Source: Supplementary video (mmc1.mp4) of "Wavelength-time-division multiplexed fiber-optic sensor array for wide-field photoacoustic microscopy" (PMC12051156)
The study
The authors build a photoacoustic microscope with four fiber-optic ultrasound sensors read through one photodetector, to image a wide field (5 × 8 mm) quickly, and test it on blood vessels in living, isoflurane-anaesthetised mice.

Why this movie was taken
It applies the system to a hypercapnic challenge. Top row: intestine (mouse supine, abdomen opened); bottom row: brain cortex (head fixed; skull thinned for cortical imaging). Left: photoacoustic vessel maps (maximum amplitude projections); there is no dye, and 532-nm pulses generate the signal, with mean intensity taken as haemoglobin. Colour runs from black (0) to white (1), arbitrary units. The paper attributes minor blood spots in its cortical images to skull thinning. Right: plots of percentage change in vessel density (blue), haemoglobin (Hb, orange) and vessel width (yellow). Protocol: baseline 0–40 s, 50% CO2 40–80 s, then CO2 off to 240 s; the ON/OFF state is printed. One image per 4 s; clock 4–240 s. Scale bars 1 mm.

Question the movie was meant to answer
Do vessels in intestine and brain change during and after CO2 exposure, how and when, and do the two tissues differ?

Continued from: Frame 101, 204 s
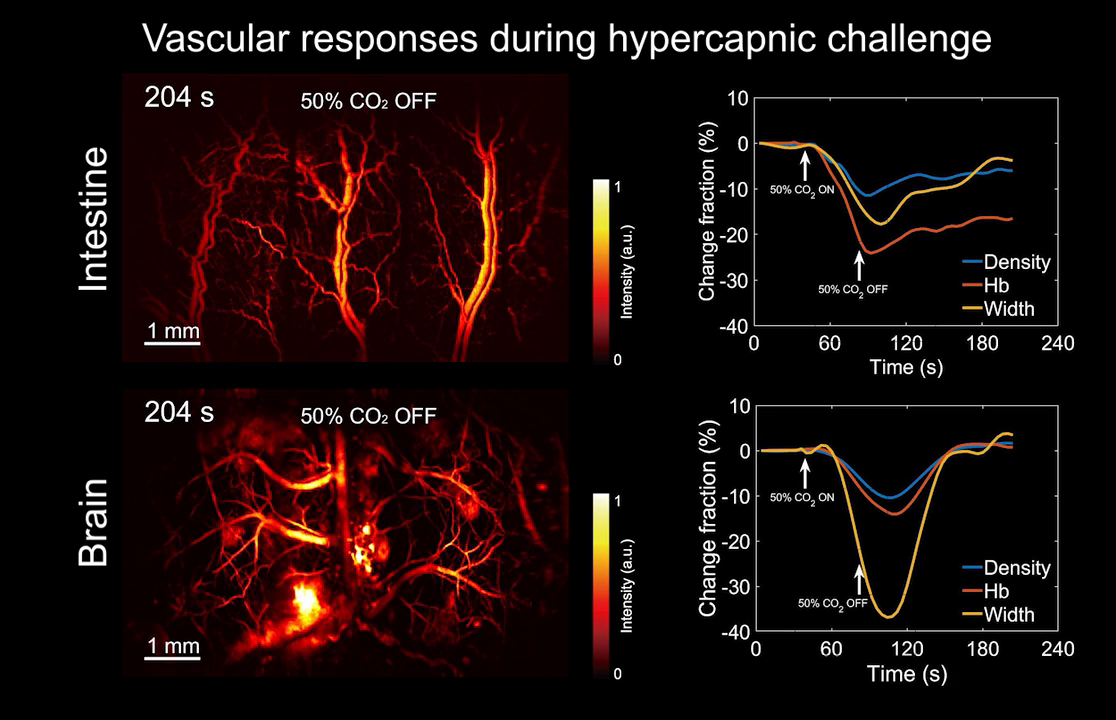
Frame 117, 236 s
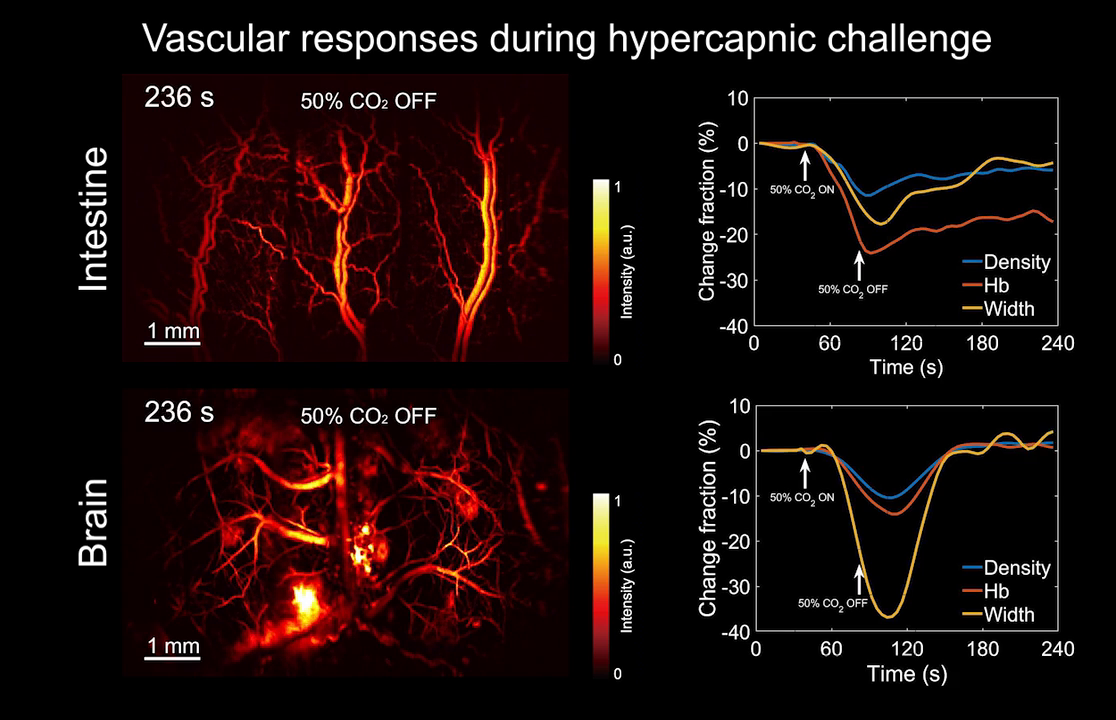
The cortex ends near its starting state while the gut trunks remain partly emptied, more than 150 s after CO2 withdrawal. The mild cortical overfilling vanishes between 208 and 212 s: mapped vessels drop from about +6% to −1% and the brightened thin branches return to baseline within a single 4-s image. A blood patch, which cannot constrict, falls slightly in the same step, and the scan's alternating line pattern skips a beat there, so images were probably lost or the head shifted. This step should not be read as a sudden constriction.

Plotted cortical width falls from nearly +4% to about +0.5% by 216–220 s, then returns to +4%, with haemoglobin and density near +1% and +1.5%. The fall spans the break, and the later rise has no clear counterpart in the resolved veins, so a slow swing in arteriolar tone is possible but width-fitting noise is at least as likely.

In the gut, haemoglobin reaches −15% near 221 s, then slips to −17%, while width eases to between −4% and −5% and density holds near −6%. Haemoglobin initially rises as width falls, so calibre is not driving these small changes. Most fine branches sit near baseline and the trunks 15–18% below, so the persistent deficit is mainly in the large vessels. Without a CO2-free control, gradual deterioration or defocus of the exposed gut cannot be excluded.

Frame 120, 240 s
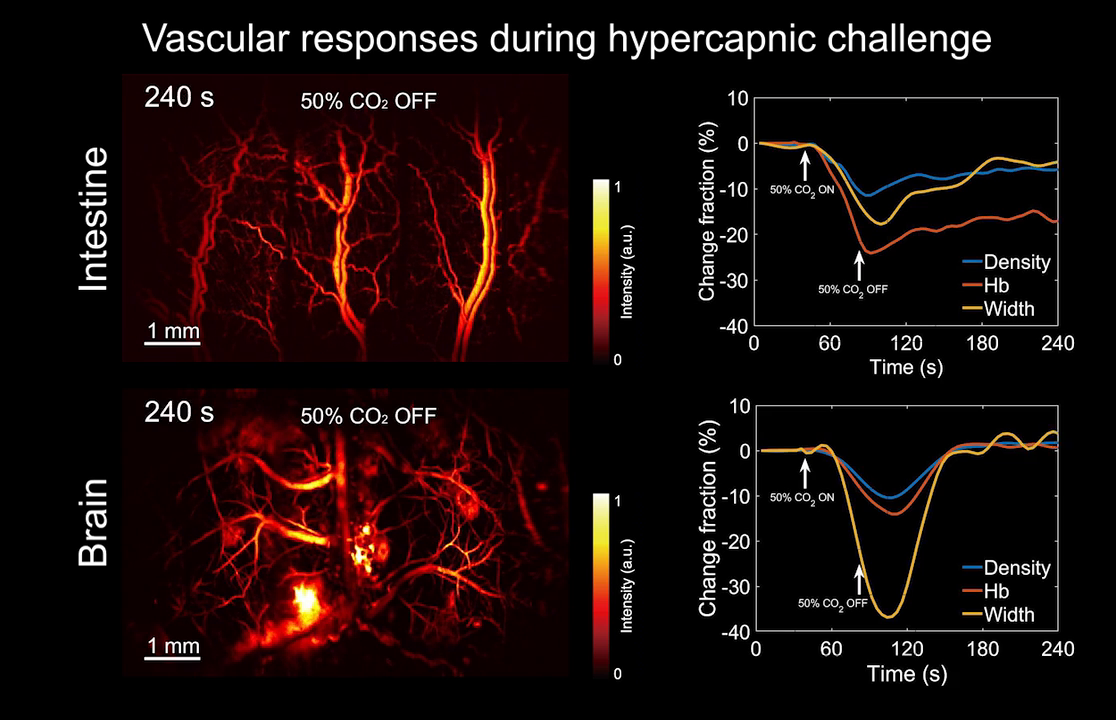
Neither vascular bed visibly changes over these last 4 s, so the recording ends with the cortex back near its starting state and the gut trunks still partly emptied. Cortical width stays near +4%, with haemoglobin and density within 2% of baseline. Intestinal width sits near −4%, density near −6% and haemoglobin near −17%, and the trunks and branches keep their layout.

Across the movie, both tissues lost blood after a delay. The gut responded first and recovered incompletely, mostly for want of blood in its large vessels, whereas the cortex responded later and more deeply in plotted width, but reversed almost fully within about 80 s of CO2 withdrawal. Cerebral arteriolar dilation, the usual response to milder hypercapnia, probably did appear, as brief filling of thin branches near 64–80 s, but it was overtaken by loss of blood across the cortex. Circulatory depression, with added constriction in the gut, remains my best guess. Low oxygen could have contributed to that depression if the CO2 mixture displaced it. Testing this would need blood pressure, blood gases and a CO2-free control.

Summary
Arteriolar muscle tone, blood pressure and venous filling together set how much blood a vascular bed holds. Here red cells report that content through haemoglobin absorption. Both beds were steady to 40 s. After CO2 onset, the gut began losing blood at about 50 s and the cortex at about 60 s. As cortical veins faded, thin branches beside a large vein, probably arterioles, filled by about 20–50% at 68–76 s, then mostly lost that gain. Gut haemoglobin and density bottomed near 90 s (−24% and −11%), and width near 100 s (−18%). Cortical measures bottomed at about 105–110 s (width −37%, haemoglobin −14%, density −10%), well after CO2 ended at 80 s. The cortex returned to baseline by about 160 s, then overfilled by about 5% in the map until an abrupt step at 208–212 s, probably a break in recording. The gut recovered in steps and ended with width −4%, density −6% and haemoglobin −17%; its trunks stayed 15–18% down while most fine branches returned. The main branches persisted throughout. CO2 dilation that was overtaken by circulatory depression, with added constriction in the gut, is my best guess; pressure was not measured.

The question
Yes: vessels in both tissues lost detectable blood during CO2 and narrowed in the plotted averages, kept declining briefly after it stopped, then recovered. They differ: the gut responded earlier, lost more haemoglobin and recovered incompletely, whereas the cortex reversed almost fully and showed a brief opposite response in probable arterioles. The 64 s and 80 s frames show the onset and that split, 124 s the turn, and 204 s and 240 s the divergence. The plots average arteries with veins and hide the split. The movie answers whether, how and when clearly for these recordings, but only partly whether the tissues differ in general. It shows no replicates or CO2-free control, the preparations differ, and the mechanism is unresolved.

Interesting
First, probable cortical arterioles filled while neighbouring veins emptied. Brief CO2 dilates mouse cortical arterioles within about 6 s (PMC11369082), and isoflurane, which pre-dilates them (PMC11568297), may have blunted the response. I am fairly confident of the split, less of vessel identity: width gains were small or unresolved. Oxygenation imaging to tell artery from vein, with blood pressure, would test it.

Second, plotted cortical width fell 37% while haemoglobin fell only 14%, although resolved veins narrowed by no more than about 10% and mainly dimmed. Small vessels may dominate the width measure, while steady blood patches dilute haemoglobin. In other work, drug-induced hypotension constricted cortical microvessels even as large vessels widened (PMC9110749). Remeasuring width by vessel class would help.

Third, gut width recovered to −4% while haemoglobin stayed near −17%, and the missing signal lay in the trunks rather than the fine branches. Mesenteric veins may have stayed underfilled or constricted; because the gut wall had also moved, defocus could mimic this. A sham-gas run, refocusing and sympathetic blockade would tell.

